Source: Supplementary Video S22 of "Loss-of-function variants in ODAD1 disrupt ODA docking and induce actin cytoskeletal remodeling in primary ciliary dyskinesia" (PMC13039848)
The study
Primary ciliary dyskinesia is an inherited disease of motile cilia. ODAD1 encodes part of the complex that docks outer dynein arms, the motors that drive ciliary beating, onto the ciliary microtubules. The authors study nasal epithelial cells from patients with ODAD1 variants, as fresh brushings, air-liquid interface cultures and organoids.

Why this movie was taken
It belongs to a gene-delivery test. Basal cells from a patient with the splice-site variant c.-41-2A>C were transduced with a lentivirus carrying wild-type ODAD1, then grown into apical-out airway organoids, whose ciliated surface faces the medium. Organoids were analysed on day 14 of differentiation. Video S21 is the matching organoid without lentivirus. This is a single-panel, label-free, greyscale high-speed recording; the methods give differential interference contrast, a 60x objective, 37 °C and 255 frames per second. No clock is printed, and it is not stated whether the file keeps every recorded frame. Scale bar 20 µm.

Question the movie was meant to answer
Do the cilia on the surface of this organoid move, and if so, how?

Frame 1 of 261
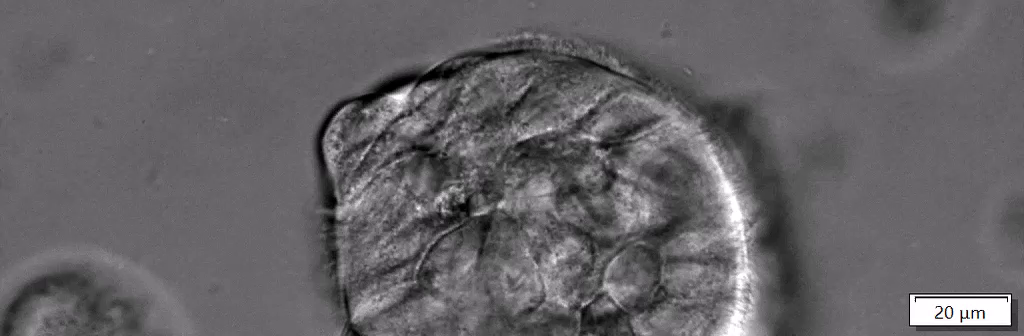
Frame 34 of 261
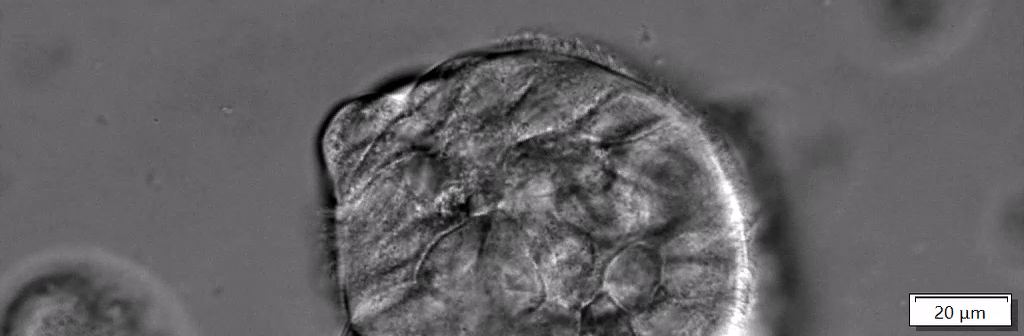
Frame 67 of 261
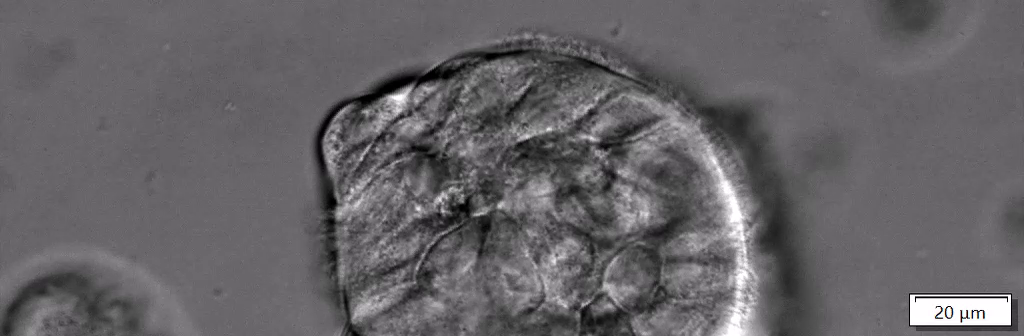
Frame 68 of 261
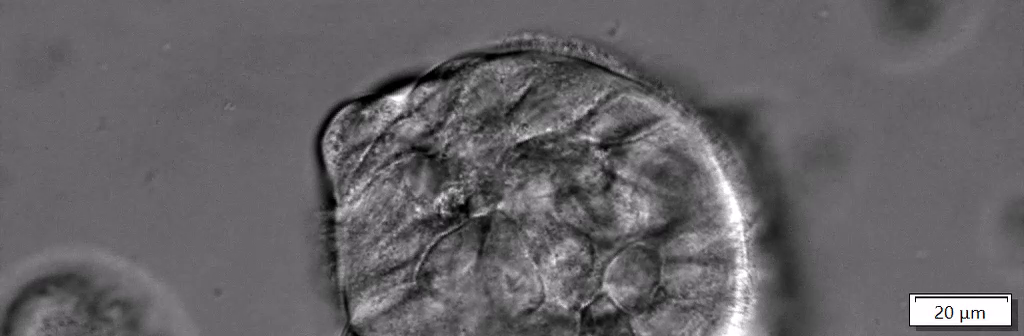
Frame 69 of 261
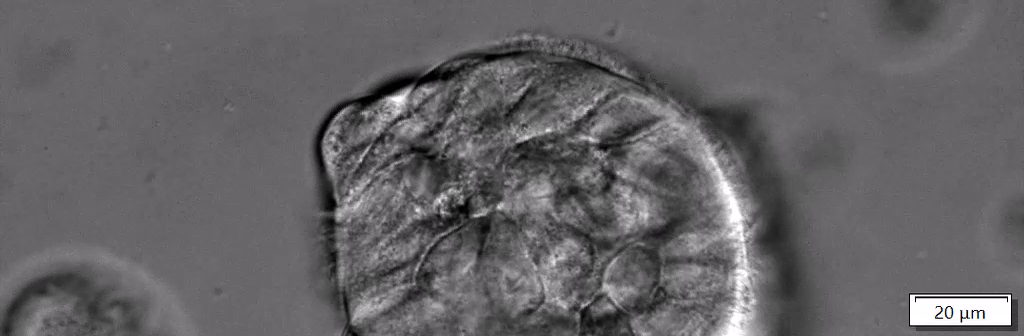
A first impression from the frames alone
One tuft holds its angle throughout while cilia on both sides beat. The tuft fades and sharpens but keeps its tilt through tens of neighbouring beats and through both rocks. Adjacent beating cilia should push fluid against a limp, passive tuft, so the lack of visible jostling suggests that it is stiff, bundled or stuck together, not merely unpowered. Inference: it may belong to an untransduced or poorly corrected cell and so act as an internal control within the rescued organoid. Mucus binding, or bending along the line of sight, could look the same.

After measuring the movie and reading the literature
Motionless cilia persist beside beating ones after gene delivery
In one patient-derived mini-airway given a working ODAD1 gene, one small tuft of cilia stays still between patches that beat again; the likeliest but untested cause is that its cell was not, or not sufficiently, corrected.

What cannot be tested comes first. Nothing in this label-free movie shows whether the tuft's cell expresses the delivered gene, and a still tuft among beating cilia did not recur in the only other rescued organoid, S20, where 6 of 6 edge windows move.

What is seen is solid but small: one tuft in one organoid. Between two beating patches it holds its place through all 261 frames. After jitter removal, fast-band power is 2.2, as in the cell body (1.4-4.3), against 24 and 83 in the patches above and below. Its tilt varies by 1.3 degrees SD, against 10.8 in the low patch. Tip jitter is 25 nm, a little above the median for static body texture but within its range. A regular 0.5 degree swing added to the same pixels would be detected at all five frequencies tried; 0.25 degree would not always be. Its contrast varies more than the body's, 2.1% against 0.7%, so slight focus change or motion along the line of sight is not ruled out.

It is not the only still place. Of nine edge windows, three are still and six move. Cilia in the matching untreated organoid, S21, are still in 3 of 3 windows, and the tuft resembles them.

The likeliest explanation is uneven rescue between cells. In the paper's stained organoids, some cilia lack clear V5 or DNAH9 beside positive ones. Against this, the stated dose is about 87 infectious units per cell, so weak or silenced expression may be needed. The text reports coordinated beating and the motility plot counts whole organoids, so still stretches would not appear there.

The first reader's added argument, that an unjostled tuft must be stiff or stuck, is undecided rather than supported. Two drifting particles near the top patch suggest about 4-50 µm/s, depending on the unknown file rate. Under assumed rigidities, a passive 4 µm cilium would then bend 0.4-36 nm, mostly under the jitter; faster flow or longer, softer cilia would give visible bending. Flow at the tuft itself was not measured.

The kind of result is known: Chhin and colleagues described lentivirus-treated DNAI1 patient aggregates as mosaics of immotile and beating cells. What remains new is one measured ODAD1 example. Filming a tuft, washing it with a mucolytic, then staining the same cell for V5 and DNAH9 would settle the cause.

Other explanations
1. Stiff, bundled or stuck tuft inferred from missing jostling (needed cause, about 0.12). For: no jostling above noise. Test needed: flow at the tuft and cilium rigidity; neither is available. The inference is weak: two debris particles near the top patch moved about 0.14 and 0.19 µm/frame, i.e. about 4-5 µm/s at an assumed 25 fps or 35-50 µm/s at 255 fps. With assumed rigidity 1e-22 to 8e-22 N m² and length 4 µm, a passive cilium bends 0.4-36 nm, against 25 nm jitter. Against my reading: at 200 µm/s the softest case bends 142 nm, and 6 µm cilia up to 163 nm at 50 µm/s, which would be seen; and oscillating near-field flow was not measured. So stiffness is neither shown nor excluded.
2. Mucus or debris holding a competent tuft (about 0.13). No strand is visible, but clear mucus would not show. Authors note adherent mucus in nasal samples, not in organoids.
3. Motion along the line of sight or a beat outside focus (about 0.08). For: contrast varies 2.1%. Against: no dominant beat-like peak above the body null.
4. Immature or non-motile protrusions on a corrected cell (about 0.07); not testable.
5. Compression artefact: beating is resolved a few µm away, but tiny motion smoothed by the codec is not excluded, since the injections were made after compression.

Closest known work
Nearest: PMC2650261 (Chhin 2009, opened by passages): lentiviral DNAI1 in patient airway cells; 'HAECs aggregates are mosaics composed of cells with immotile cilia and other cells with beating cilia', with about half untransduced. Same: lentiviral outer-arm rescue in spherical cultures, still beside beating cilia. Left as new: one measured example in an ODAD1 apical-out organoid. PMC12633742 (Dnai1 mRNA, opened by passages): rescue measured as active area and percentage of active ciliated cells. PMC8835943 (ODAD1; not opened, abstract): loss gives mostly immotile cilia.

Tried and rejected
My earlier 0.25 degree sensitivity claim failed at some frequencies and is now 0.5 degree. My earlier statement that S20 supports mosaicism is withdrawn: 6 of 6 windows move. A 0.115 cycles/frame tip peak lies within the body null. Per-line displacement failed on low-contrast edges, giving 0.46-0.47 px on the still left flank, so it is used only for the tuft. Particle tracker jumps several pixels at times; only end-to-end speeds are used. A search for airway-cilium stiffness gave no usable value.

